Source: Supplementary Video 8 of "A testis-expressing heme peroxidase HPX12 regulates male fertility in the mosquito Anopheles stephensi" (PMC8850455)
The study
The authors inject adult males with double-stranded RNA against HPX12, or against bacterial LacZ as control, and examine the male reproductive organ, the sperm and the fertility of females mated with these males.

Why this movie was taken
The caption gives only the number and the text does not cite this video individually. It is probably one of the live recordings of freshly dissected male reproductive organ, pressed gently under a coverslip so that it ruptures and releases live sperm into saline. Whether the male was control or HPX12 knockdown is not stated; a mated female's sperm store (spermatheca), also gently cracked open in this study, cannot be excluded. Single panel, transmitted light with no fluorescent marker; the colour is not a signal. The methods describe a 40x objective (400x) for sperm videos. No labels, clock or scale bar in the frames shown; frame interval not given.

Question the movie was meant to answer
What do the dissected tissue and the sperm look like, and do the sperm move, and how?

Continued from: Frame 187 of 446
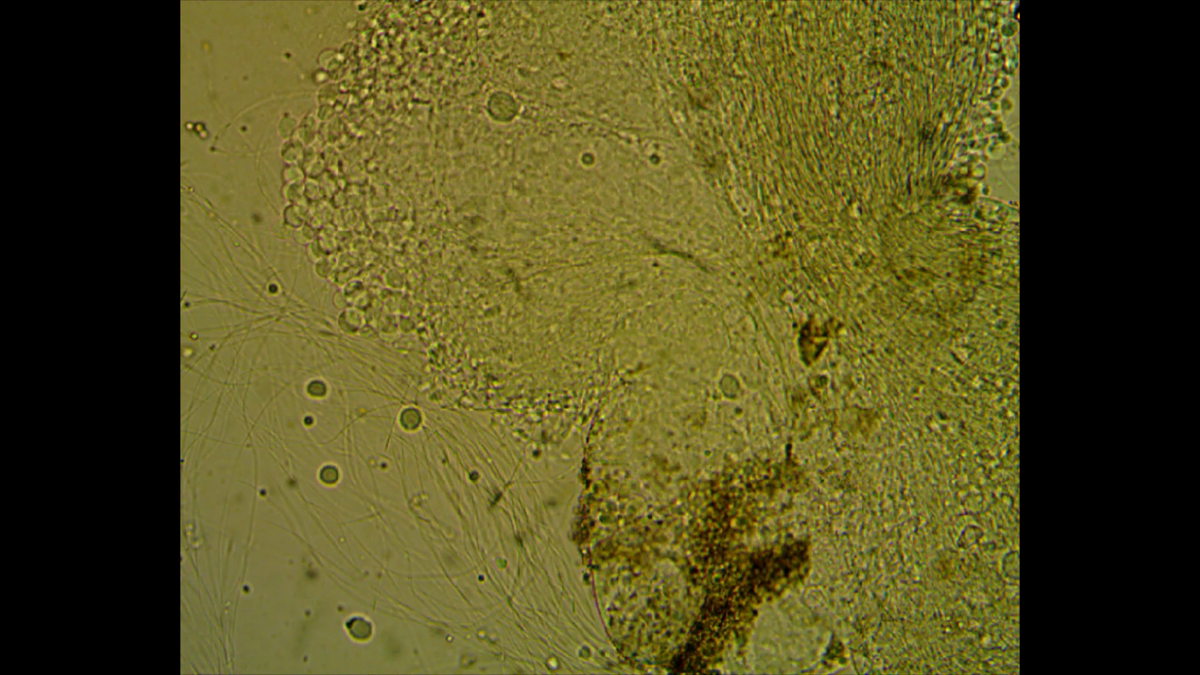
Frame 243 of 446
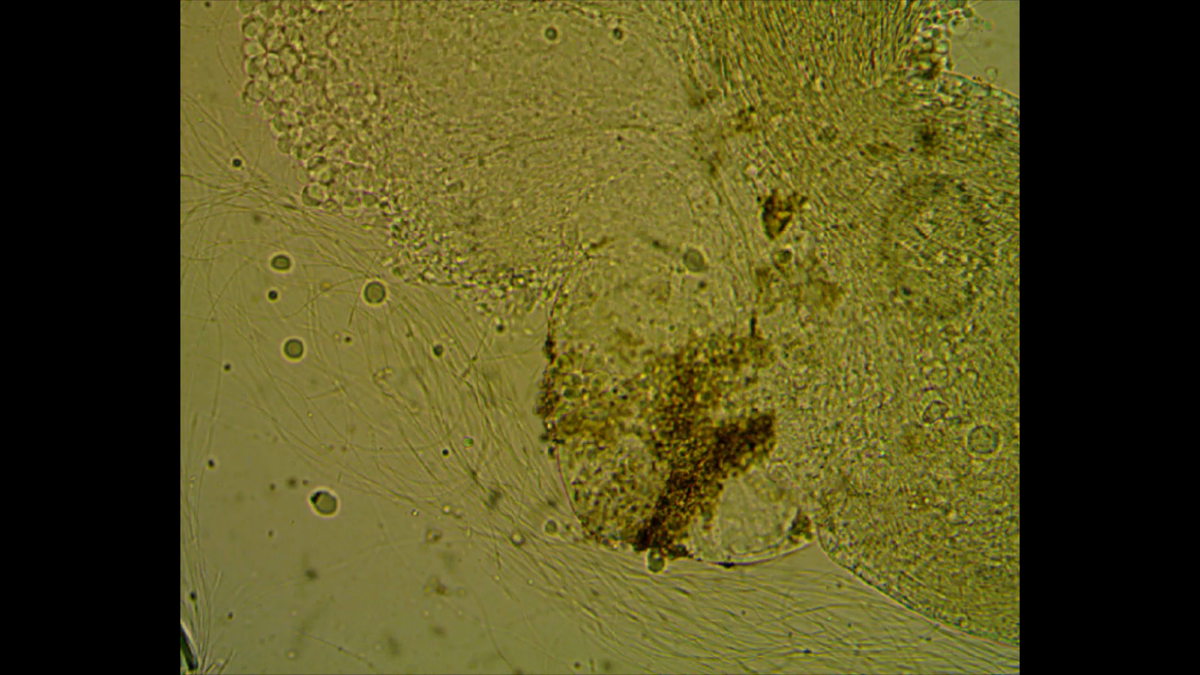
The free sperm form a broad sheet of near-parallel flagella that sweeps around the rounded end of the pigmented structure and along the neighbouring lobe. They lie outside both smooth borders, and no opening is visible there, so they probably escaped elsewhere and kept some of their bundle alignment. Early on, the preparation is nearly still and the threads hold their fan. Then tissue, droplets and sperm shift together as the slide moves, so again no swimming is shown.

The clear patch beside the densest pigment lies within the structure's outline, and its grainy interior makes an air bubble less likely and an unpigmented or swollen part more likely.

The neighbouring lobe is finely grainy, contains a few round outlines and has a thin, smooth edge on opposite sides, fitting a largely intact organ, perhaps testis or accessory gland. How it joins the sperm band is unresolved. The dark ring over it stays put as tissue moves, so it is probably optical dirt.

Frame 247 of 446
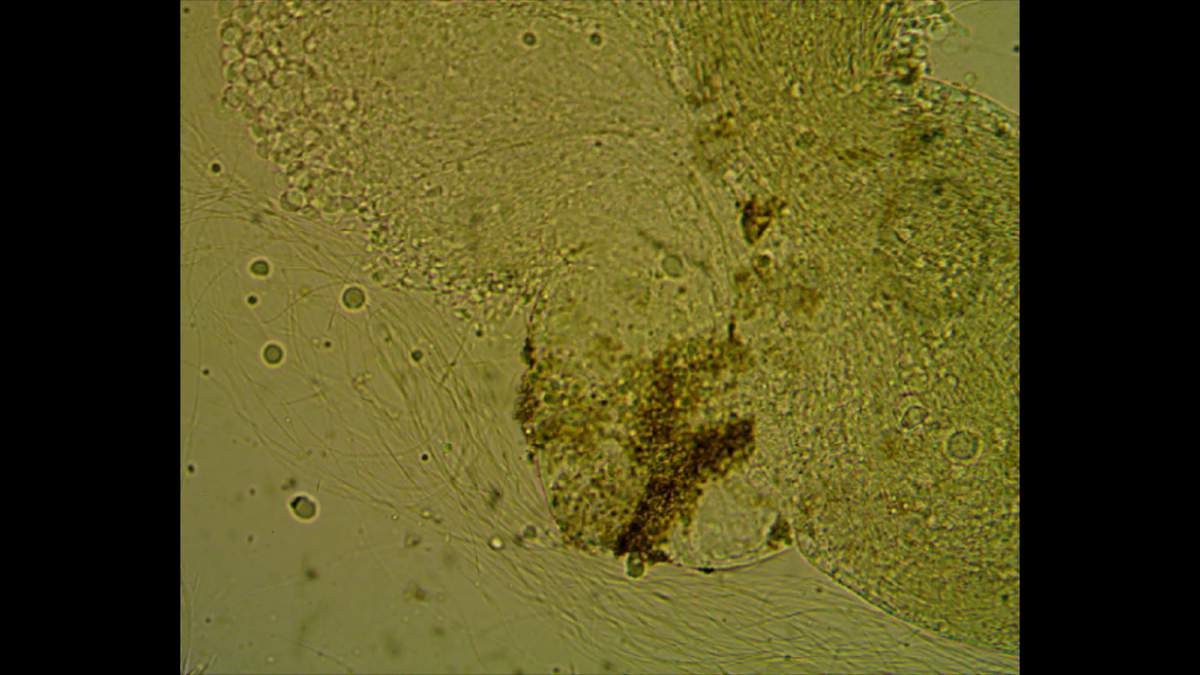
The sperm and organ show no visible reorganisation over these few frames. The preparation rests, makes a small step, pauses and then makes a larger one. The pigmented sac, the globules, most saline droplets and the fanned sperm all travel together, so the specimen was moved and the sperm did not swim. The threads keep their sweep around the sac's closed end, and the packed band sheds none. Any small flagellar bend would be hidden by the steps, so motility remains unproven.

Shared movement also helps separate tissue from optical dirt. The pigment granules, the clear compartment and the arching threads in the pale lobe keep their mutual spacing as they travel, consistent with all of them belonging to one preparation, though not necessarily at one depth. The large dark ring over the grainy lobe stays fixed, supporting optical dirt, whereas the smaller round outlines nearby travel with the lobe and are probably droplets, vesicles or cells in or on it.

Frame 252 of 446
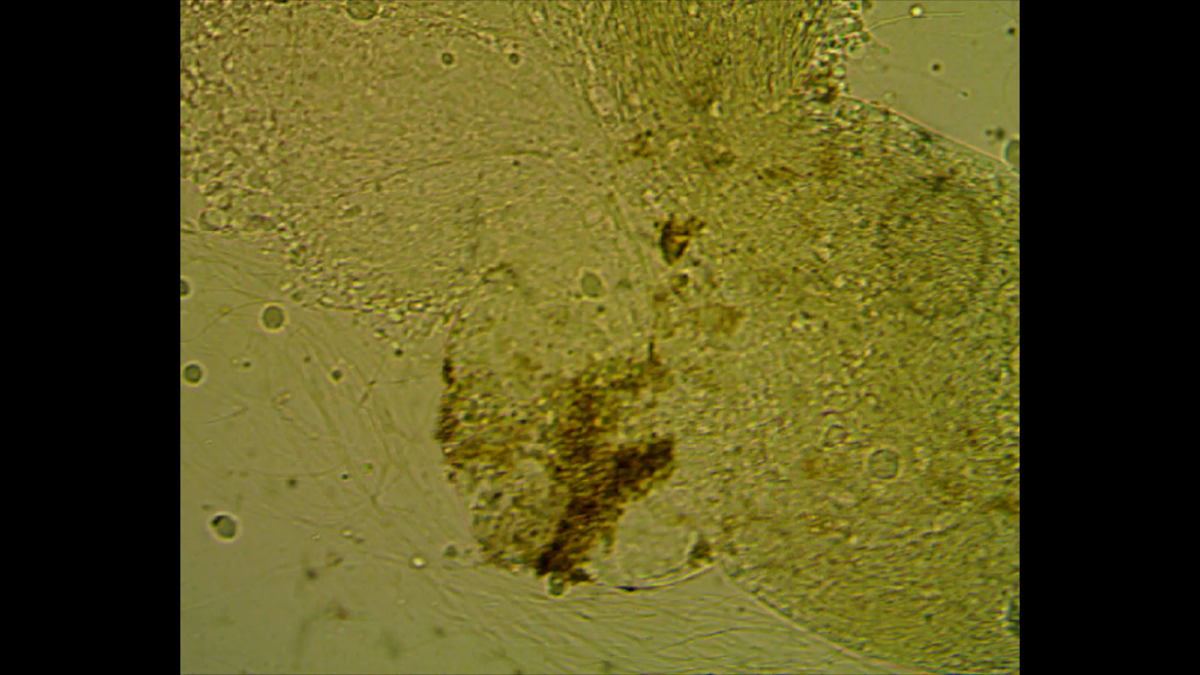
The sperm and surrounding organ are carried along without reorganising: pigment, globules, saline droplets and the droplets on the grainy lobe all shift by the same amount, slowly at first and then faster, so the slide was moved. The finest free threads fade during the faster part, which is motion smear and not flagella dispersing or swimming off. Motility remains untested.

The move exposes more of the junction between the packed sperm and the grainy lobe. The striated band frays into short, wavy, near-parallel strands and passes into the lobe's granular content with no wall visible between them, while the lobe's smooth outer edge begins at a globule-covered corner beside the band. One explanation is that the lobe is a torn testis or seminal vesicle and the band its sperm bulging from the opening. This continuity favours a sperm-bearing organ over an accessory gland, although overlap at different depths could look the same and no tear is resolved.

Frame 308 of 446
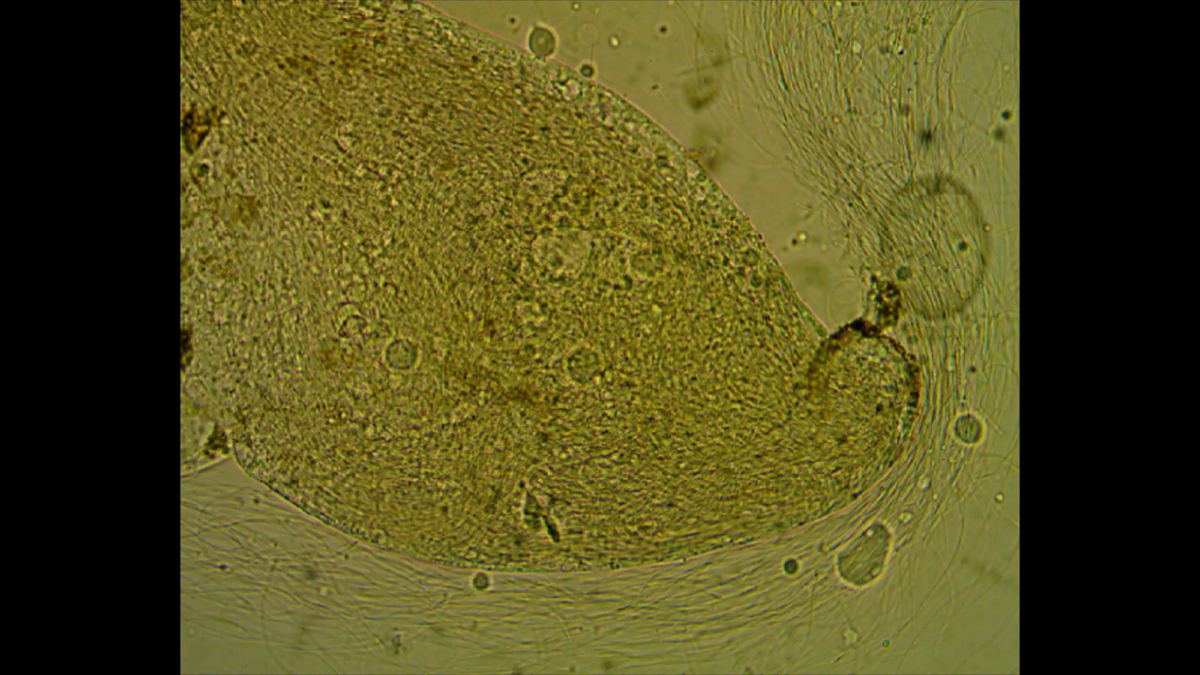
The lobe now looks like a sac packed with sperm. As the slide is moved, its whole far end comes into view: a thin, smooth wall encloses fine, wavy striations that curve with it, interrupted by clear round vesicles or cells. This fits a testis or seminal vesicle better than an accessory gland. In Anopheles gambiae, the testis's reservoir of mature sperm shows loose thread-like striations, and the cysts of immature sperm look like circular cellular structures (PMC1570359); the round bodies here could be such cysts or single cells. The striated band meets the sac at a narrower waist, where the smooth wall gives way to the band's ragged, globule-fringed flank. Sperm bulging through a tear there would explain this, although no torn edge is resolved.

At the sac's tip sits a rounded knob with a dark, granular rim and a small attached clump. It may be pigmented sheath or a duct stump, but a trapped droplet is possible.

Free flagella run along the outside of the wall, round this tip and up its other side, so sperm have spread widely. Their layout travels with the sac, with no swimming visible; the brief loss of fine detail was motion smear.

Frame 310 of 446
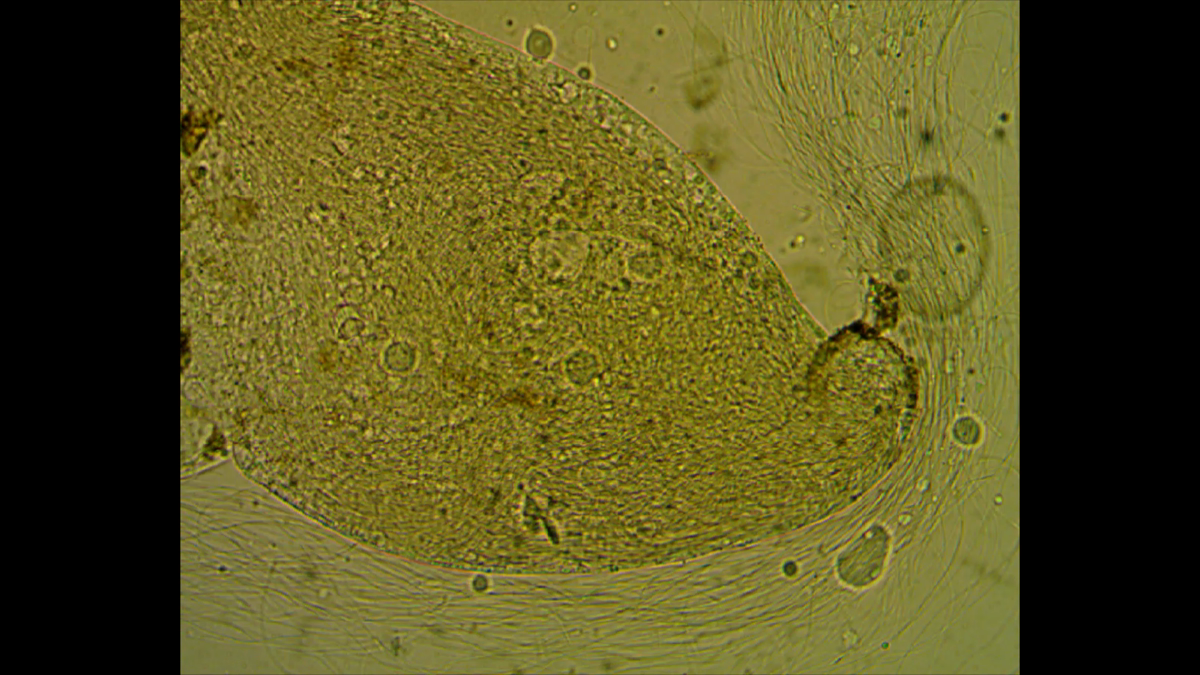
The sperm-filled sac and the free sperm outside it do not visibly reorganise over this very short interval. The wall, the vesicles within the sac, the dark-rimmed knob and the saline droplets all take the same tiny step, so the preparation was moved slightly again. The free flagella keep their sweep past the knob and their spread beyond it, with no sperm seen leaving the sac or swimming off.

Inside the sac, the fine wavy striations differ slightly in detail between frames. Packed flagella bending in place could do this, but such faint texture also changes with noise and the small step, and no wave can be followed, so motility stays unproven.

The knob and its attached clump keep their contact with the wall, and the knob's interior shows the same fine texture as the sac. This slightly favours a fold or stump of the organ over a trapped droplet, though overlap is possible. The dark angular mark over the sac shares the tiny step, so it is probably a particle or fragment in or on the sac.

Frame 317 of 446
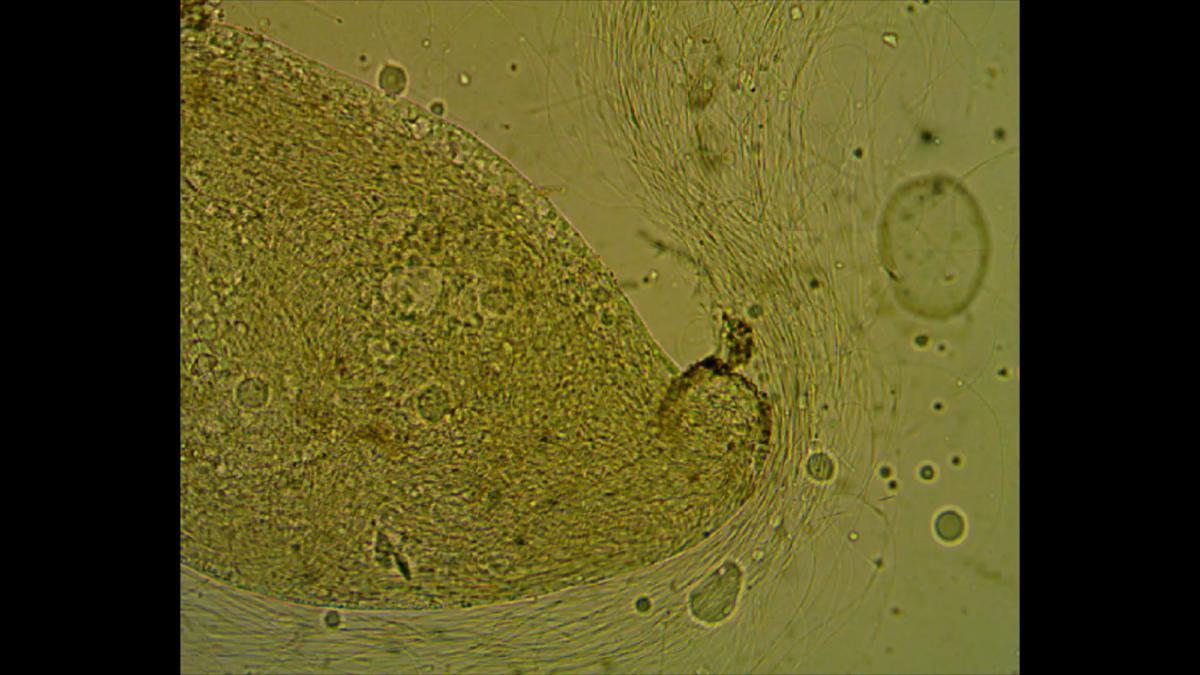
The sac and the sperm outside it are carried along together, fast at first, with a brief pause and then another step. Wall, vesicles, knob and free droplets all travel the same distance, and the dark angular mark on the sac goes with them, so the slide was moved. The free flagella blur during the fast part and return in the same sweep, leaving motility untested.

The move reveals more of the sperm tract's outer side. A dense stream of near-parallel flagella rounds the sac's tip and continues past the knob, thinning outward into single, gently looping threads in open saline. This fits bundles loosening at their margin, although no separation is seen. Just beyond the knob, a thread-poor gap lies between wall and stream, with no flagella seen crossing it there, so sperm probably did not leak through that stretch of wall. The knob and clump stay attached, still favouring part of the organ.

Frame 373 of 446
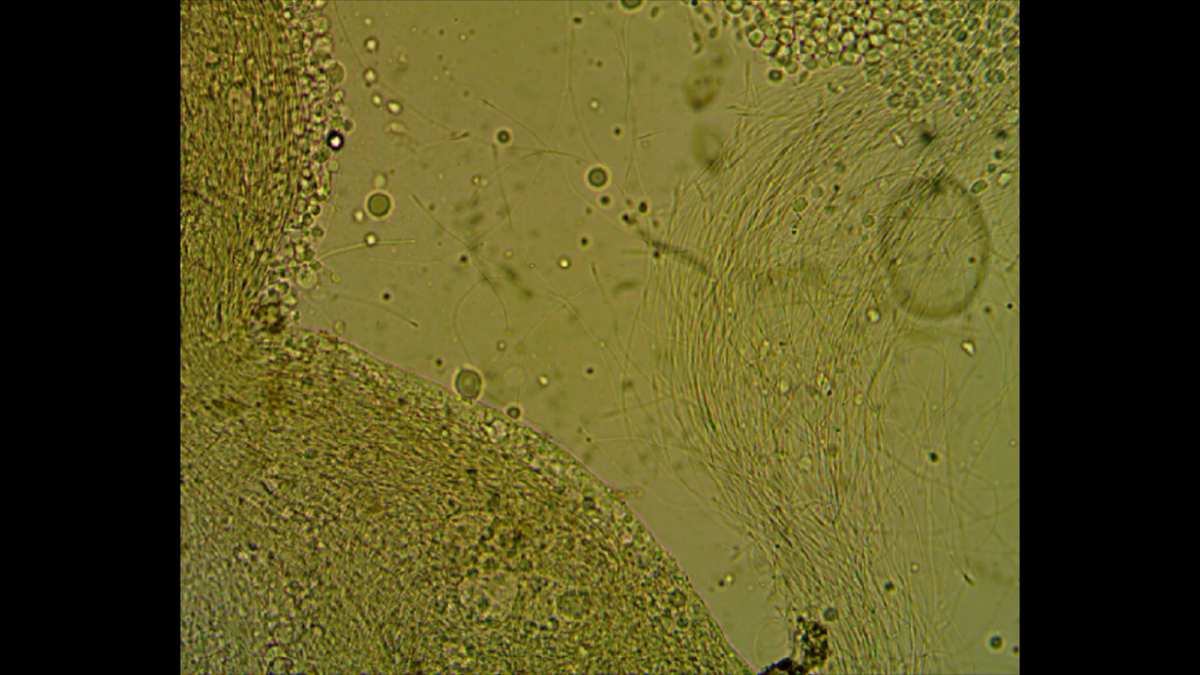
The sperm-filled sac is again carried as one piece, quickly at first and then slowing almost to rest. In the final still stretch, the free flagella keep their curves and crossings, so no progressive swimming is visible, though small or fast beats could be missed.

The tract now shows a sharp contrast in its boundary. Past the waist, the packed sperm are edged by loose globules, and several single threads project from that fringe into the saline. Below it, the sac wall stays smooth, with pale, rounded, cell-like bodies just inside, perhaps lining or germ cells. The single threads therefore probably escaped along the ragged flank, although none is seen leaving. The gap between wall and stream stays empty near the knob; farther up, scattered flagella cross it.

The dense stream does not arise from that flank. It bypasses it and leads to a cobblestone-like cluster of closely pressed round bodies, so it may have another source, such as a second tear or the other testis. The bodies could be immature germ cells spilled from a testis, which would support a male source, but gland cells or secretory vesicles remain possible without resolved nuclei.

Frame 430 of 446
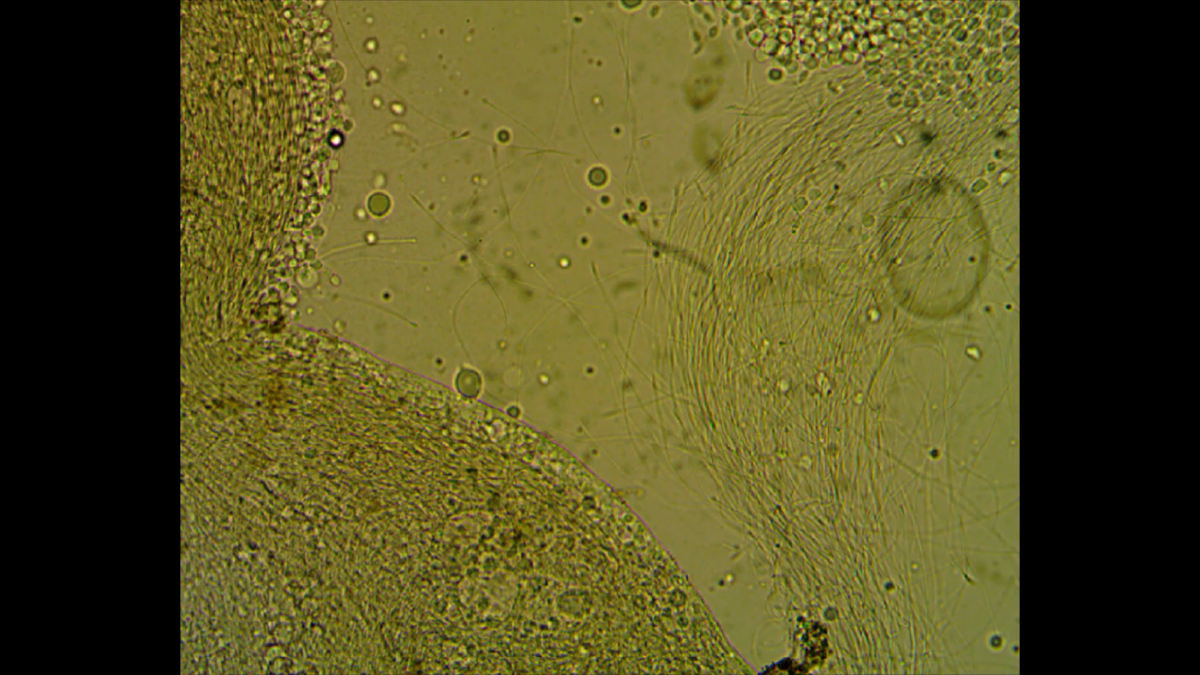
The individual free sperm at the sac's ragged flank neither swim nor visibly bend in what is probably the cleanest motility test so far, because the sac wall, globules and pigment clump stay essentially in place. The threads projecting from the globule fringe keep the same curves and visible ends before and after a brief focus shift midway, when the wall darkens and some thread ends fade and return. A large, sustained beat is therefore unlikely in these particular sperm, though fine or very fast beating could still fall between frames. Several free threads taper into a short, dark, rod-like end, probably the slender sperm head.

In the dense stream and packed band, fine striations change in detail, partly with that focus shift. In the later, sharply focused part, a few small bodies in and beyond the stream creep in different directions while the sac wall hardly moves. Low-amplitude flagellar bending could stir them, but slow fluid drift or Brownian motion could too, and no wave can be followed.

The cobblestone cells and packed sperm keep their arrangement, with no further release visible. Quiescence, tangling and lost viability therefore remain possible, and none can be attributed to HPX12 loss without knowing the treatment.

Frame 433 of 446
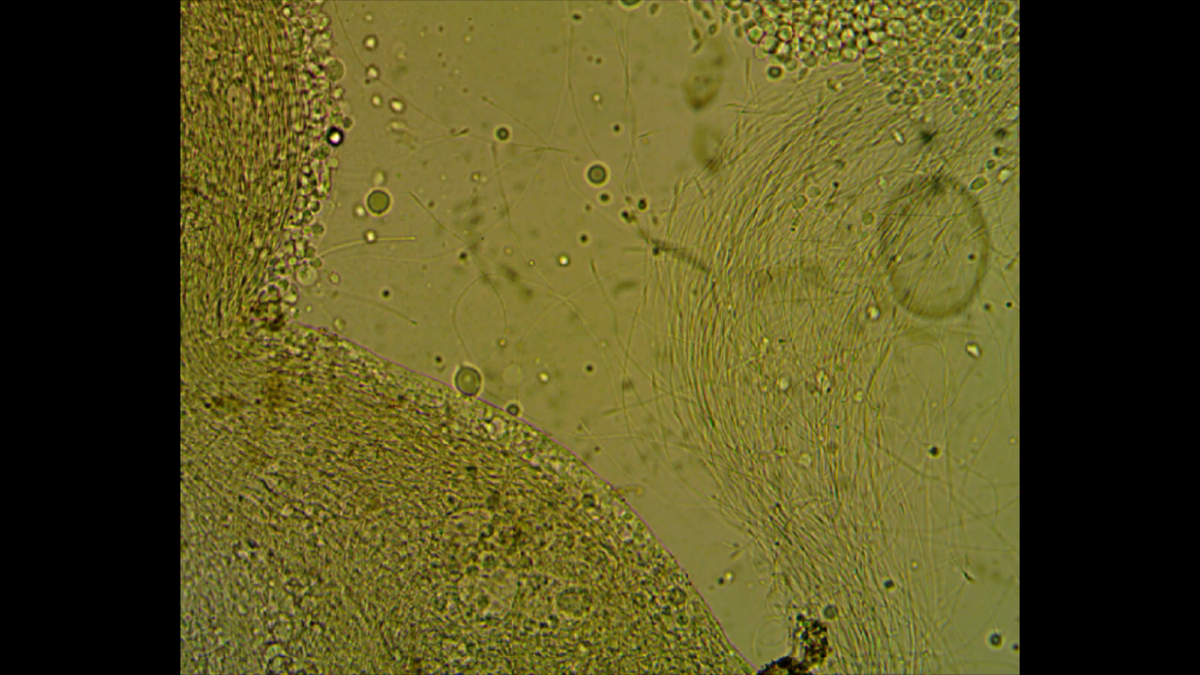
The sperm show no swimming, release or rearrangement over these few frames. The sac wall, globule fringe, free droplets and loose flagella all take the same tiny step, so the preparation shifted slightly. The projecting threads by the waist keep their curves and their spacing from the fringe, which extends the earlier evidence against a large, sustained beat in these cells, though the interval is too short to exclude a slow one.

One projecting thread is thicker and brighter than its neighbour, and both seem to arise close together in the fringe. It may be several flagella stuck side by side, perhaps by seminal material, but better focus alone could make a single flagellum look this way. A small bright droplet on it keeps its place along the thread, suggesting attachment, although overlap is possible.

Fine texture in the packed band varies slightly, no more than this step and noise could explain, so motility remains unproven.

